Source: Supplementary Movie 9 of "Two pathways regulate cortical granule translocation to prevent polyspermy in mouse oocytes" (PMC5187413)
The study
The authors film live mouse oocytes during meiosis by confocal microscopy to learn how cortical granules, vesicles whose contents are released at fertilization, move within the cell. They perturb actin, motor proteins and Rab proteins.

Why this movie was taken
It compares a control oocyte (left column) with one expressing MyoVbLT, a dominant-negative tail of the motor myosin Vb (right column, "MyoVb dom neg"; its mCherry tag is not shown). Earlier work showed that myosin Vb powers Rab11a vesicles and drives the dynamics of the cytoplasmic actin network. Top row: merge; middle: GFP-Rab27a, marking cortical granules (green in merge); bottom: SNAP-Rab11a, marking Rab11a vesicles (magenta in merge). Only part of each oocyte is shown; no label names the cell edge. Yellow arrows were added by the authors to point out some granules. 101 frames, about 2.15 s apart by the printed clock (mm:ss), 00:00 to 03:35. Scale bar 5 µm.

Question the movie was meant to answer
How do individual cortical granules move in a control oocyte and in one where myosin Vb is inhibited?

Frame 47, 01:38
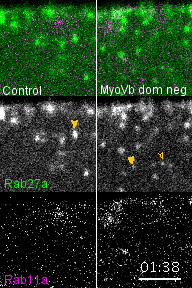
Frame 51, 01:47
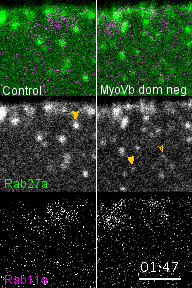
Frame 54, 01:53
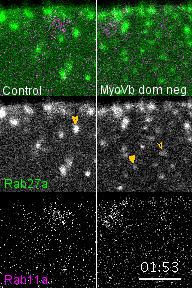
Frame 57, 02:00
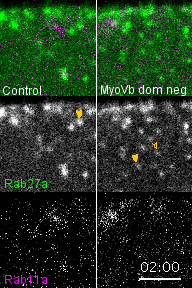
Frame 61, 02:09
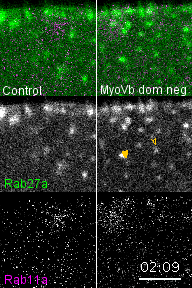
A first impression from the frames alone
The Rab11a focus leads and the granule trails at a distance, rather than the two overlapping as one carrier. Seen: at 01:30 a Rab11a focus lies about 2 µm from the granule's resting site while the Rab27a granule blurs about 1 µm behind it. The granule catches up by 01:32 and goes obliquely deeper, nearly 3 µm in about 6 s. Around 02:49-02:54 another granule, 1.5-2 µm behind an outward-moving Rab11a focus, starts along a similar path and then fades. Established: hitchhiking on Rab11a vesicles predicts overlap of granule and vesicle, and Rab11a vesicles organize the actin network. Inference: a gap of 1-2 µm is larger than either organelle, so the pull may pass through actin filaments nucleated at the vesicle, an elongated tether, or a wake in the network. Sequential acquisition of the two channels could create some apparent offset, but a micrometre-scale lead seen before the granule moves is hard to explain this way unless the interval between channels is long. Two instances in a noisy channel could be chance.

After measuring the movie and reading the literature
Granule ride begins alongside its Rab11a carrier
Of two cases in which a granule seemed to be pulled by a vesicle 1-2 µm ahead of it, one looks like the hitchhiking the authors already describe (vesicle beside the granule before the ride, a wide gap in one frame only) and the other shows two organelles that neared each other and parted.

Cortical granules in mouse oocytes can reach the surface by attaching to Rab11a vesicles. The first reader proposed that in this movie the vesicle runs 1-2 µm ahead and pulls the granule across a gap, perhaps through actin. Two tests the idea needs could not be run: channel and section timing are not stated, and actin was not imaged. A third, Rab11a around burst onsets, came out negative for both that idea and mine: a focus within 0.7 µm in 3 of 38 onsets (1.6 by chance) and 1-2.4 µm ahead in 5 of 38 (3.1 by chance). What follows therefore concerns the two cited events.

In the first, the gap is real but brief. At 01:30 (frame 43) Rab11a lies 1.08-1.49 µm ahead of a blurred granule, depending on how the blur is measured. Separations over frames 42-46 are 0.42, 1.08, 0.64, 0.32 and 0.27 µm, during a 3.6 µm run. A Rab11a focus was within 0.53 µm of the resting granule in 4 of the 7 preceding frames; in the other 3 the brightest signal was 1-1.9 µm away. None of 29 windows from other resting granules had as much Rab11a alongside. The wide gap falls in the one frame where the granule is smeared. Each frame is a projection of three or six sections, so a fast pair can look separated; this is inference. The authors accept up to 1.5 µm between centres as hitchhiking, so the event fits their definition.

The second event is not transport. A bright Rab11a focus passes 1.3-2.4 µm from a granule partly hidden by a label; the granule rises about 0.8 µm, then falls back as the focus jumps away.

Over 97 control steps above 0.5 µm, Rab11a is raised at the granule and up to 0.95 µm ahead, not farther. The forward bias is weak (p=0.03-0.05) and vanishes with a stricter threshold without the first event; a forward signal at 0.95-1.55 µm one frame later (p=0.03) goes against my reading. In Movie 7, one carried granule trails by up to 0.56 µm before release; the next, 0.24-0.52 µm away, has no consistent side (Rab11a leads in 5 of 13 steps, the granule in 6).

The paper describes granules latching onto passing Rab11a vesicles and draws them in contact (Fig. 6e); its reviewer raised an actin-based alternative. In fungi, endosomes lead hitchhiking peroxisomes. A short real lag in oocytes remains possible; a pull across a gap is not supported by these two events.

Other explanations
1. Short flexible link, Rab11a truly in front and the granule swinging behind: about 15%. For: frame 43 gap that closes; the weak forward bias (p=0.03-0.05); the first Movie 7 granule trails by up to 0.56 µm before being dropped; the same behaviour in fungi. Against: bias lost at the stricter threshold without instance 1; the second Movie 7 granule has no consistent side (5 vs 6 of 13).
2. Pull across 1-2 µm through actin, a long tether or a network wake (first reader's inference): about 5%. For: Rab11a vesicles are nodes of the actin network; the forward signal one frame later (p=0.033); 5 of 38 onsets with a focus 1-2.4 µm ahead, above the null of 3.1 but not significant. Against: nothing 0.95-2.4 µm ahead at the burst (z 0.4); instance 2 drops back as Rab11a leaves. Not excluded; no actin imaged.
3. Chance noise clusters: about 5% for instance 1 (post hoc p about 0.02; 0 of 29 matched windows). Excluded for the focus of instance 2, followed about ten frames.
4. Fixed offset between channels: panels align; a weak cross-correlation maximum near +2 px in x (0.24 µm) could add to, not explain, a one-frame gap.
5. Exchange of two granules in frame 43: two lobes are visible; one moving granule fits more simply.

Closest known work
PMC5187413 (source, opened): nearest. Same organelles, latching to a passing Rab11a vesicle, association accepted up to 1.5 µm. Left over: which partner leads, not reported and not settled here.
PMC5176036 (opened, passages): in Ustilago maydis, early endosomes lead hitchhiking peroxisomes, kinesin-3 about 400 nm ahead; the peroxisome "waves" behind and stops when the endosome dissociates. Differs: fungus, microtubules, smaller gap.
PMC9882315 (opened, passages): Woronin body and peroxisome co-migrate without an obvious leading bias; in one kymograph PxdA switches from leading to following.
PMC4895713 (opened, passages): endosome motility drives undirected organelle motion; related to the wake idea, no gap measured.
PMC5021521 (search abstract only, not opened): Spir and myosin V recruited to Rab11 vesicles; no granules.
Nothing new is established.

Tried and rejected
Hot pixel (rejected). Panel misregistration (none). Cross-correlation for a fixed channel offset (too weak). Forward-minus-backward Rab11a at two thresholds, three lags, with and without instance 1: weak, threshold-dependent, p values uncorrected for the many bins; no asymmetry one frame before the step (p=0.20-0.55 without threshold change); one far bin shows less Rab11a ahead than behind (1.55-2.5 µm, p=0.006-0.03). Rest-to-burst onsets, N=38: negative for contact and for distant lead; the detector has low power in this noisy channel. My earlier statement that a gap larger than contact is excluded by the aggregate was too strong and is withdrawn. A check failed on an import.

